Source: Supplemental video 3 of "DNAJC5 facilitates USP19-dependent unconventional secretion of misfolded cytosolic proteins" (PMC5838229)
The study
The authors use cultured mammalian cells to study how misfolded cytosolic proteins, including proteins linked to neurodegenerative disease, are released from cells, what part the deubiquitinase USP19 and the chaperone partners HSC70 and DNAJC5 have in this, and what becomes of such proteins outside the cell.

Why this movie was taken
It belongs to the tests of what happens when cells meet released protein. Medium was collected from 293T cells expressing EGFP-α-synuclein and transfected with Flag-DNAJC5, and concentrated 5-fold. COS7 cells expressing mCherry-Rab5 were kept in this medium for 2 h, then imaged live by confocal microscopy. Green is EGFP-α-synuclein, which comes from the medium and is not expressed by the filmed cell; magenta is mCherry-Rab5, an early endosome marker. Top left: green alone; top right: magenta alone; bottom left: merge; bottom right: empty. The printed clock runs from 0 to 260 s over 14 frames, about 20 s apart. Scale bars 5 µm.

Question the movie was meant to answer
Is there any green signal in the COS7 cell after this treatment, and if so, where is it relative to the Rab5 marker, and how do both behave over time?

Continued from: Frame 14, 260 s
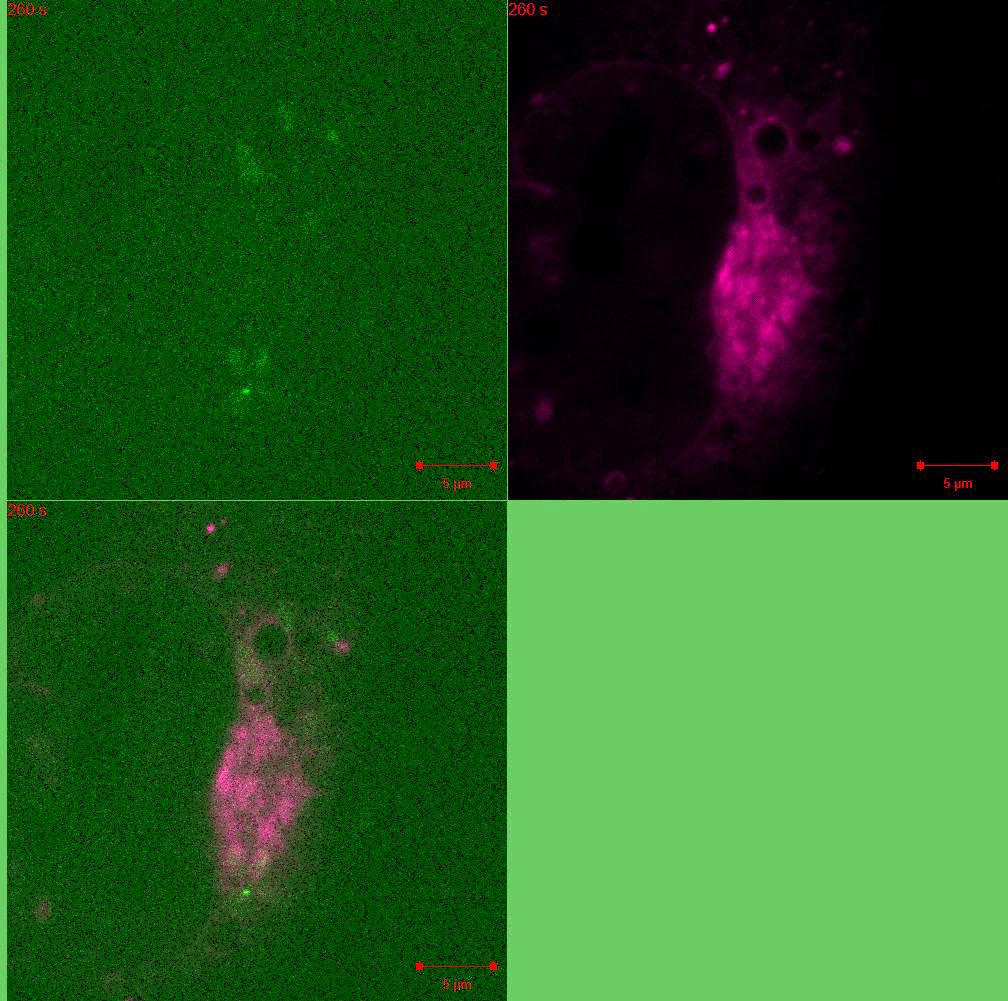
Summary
The COS7 cell holds signal that is most simply α-synuclein taken up after release by other cells, enclosed in membrane organelles. In general, Rab5 drives early endosome fusion before cargo is recycled or sent toward lysosomes. At 0 s, after 2 h in the medium, the cell already contains discrete α-synuclein bodies beside the nucleus, around a dense Rab5 cluster and several vacuoles; entry itself was not filmed. From 0 to 260 s most bodies that remain visible keep their places. One compact spot above the largest vacuole shifts about 1 µm between 100 and 120 s, then jitters and drops in and out of view, probably by changing depth. Small Rab5 endosomes move much more: one appears to travel about 4 µm along the nuclear envelope by 160 s. Another stays on the largest vacuole's rim from 60 to 120 s, and a further contact is seen at 200 s, without proven fusion. Between 180 and 260 s a Rab5 endosome closes from about 1.8 to 1 µm on an α-synuclein spot, without overlap. Rab5 signal over the nucleus falls by more than half, mainly through bleaching. α-Synuclein bodies dim unevenly: those outside the cluster nearly vanish, while some at its lower margin hardly change, so focus, and possibly acid quenching of EGFP (pKa about 5.9, PMC4207750), probably add to bleaching. No diffuse cytosolic α-synuclein appears, but weak release would be hidden by background.

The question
Partly answered. The cell contains signal matching EGFP-α-synuclein in discrete perinuclear bodies, clearest at 0 s and still present at 260 s. Overlap with Rab5 is partial. At 0 s several bodies sit on Rab5-bearing structures: the crescent beneath the largest vacuole, bodies at the cluster's margins, and three separate bodies with nearly twice the Rab5 around them. Compact spots at the edges of small vacuoles are not enriched in Rab5. At 80, 160 and 260 s most remaining bodies stay in place as small Rab5 endosomes rearrange around them. This supports endosomal uptake, with some cargo perhaps past the Rab5 stage. The movie does not show entry, maturation or escape. Without an untreated cell, autofluorescence remains possible, even in both channels, and without a later-stage marker the Rab5-poor bodies cannot be identified.

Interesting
1. The compact α-synuclein spot at the cluster's lower margin keeps about three quarters of its peak brightness from 0 to 260 s, while a body about 1.5 µm away loses over 80%. It is not unique: bodies inside the cluster's edge also persist. It could be densely packed or aggregated cargo, bleach-resistant lysosomal pigment, or material in a part of the cell that stays in focus. Persistence is clear; its cause is uncertain. Untreated cells, z-stacks and aggregate-specific antibodies would help.

2. The largest Rab5-rimmed vacuole lacks detectable α-synuclein in its lumen throughout, as does the smaller one beneath it, clear from 160 s, yet an α-synuclein crescent stays cupped against the largest one in Rab5-rich material. The vacuoles may receive other cargo, dilute it below detection, or arise from Rab5 overexpression. I am fairly sure of the absence of bright cargo, not of the reason. Co-feeding dextran in cells with endogenously tagged Rab5 would test this.

3. mCherry-Rab5 faintly outlines the nuclear envelope and an infolding (0–260 s). Excess Rab5 may occupy ER-continuous membrane, or endosomal tubules may lie against it. The outline is clear; the mechanism is a guess. An ER marker and lower Rab5 expression would distinguish these.

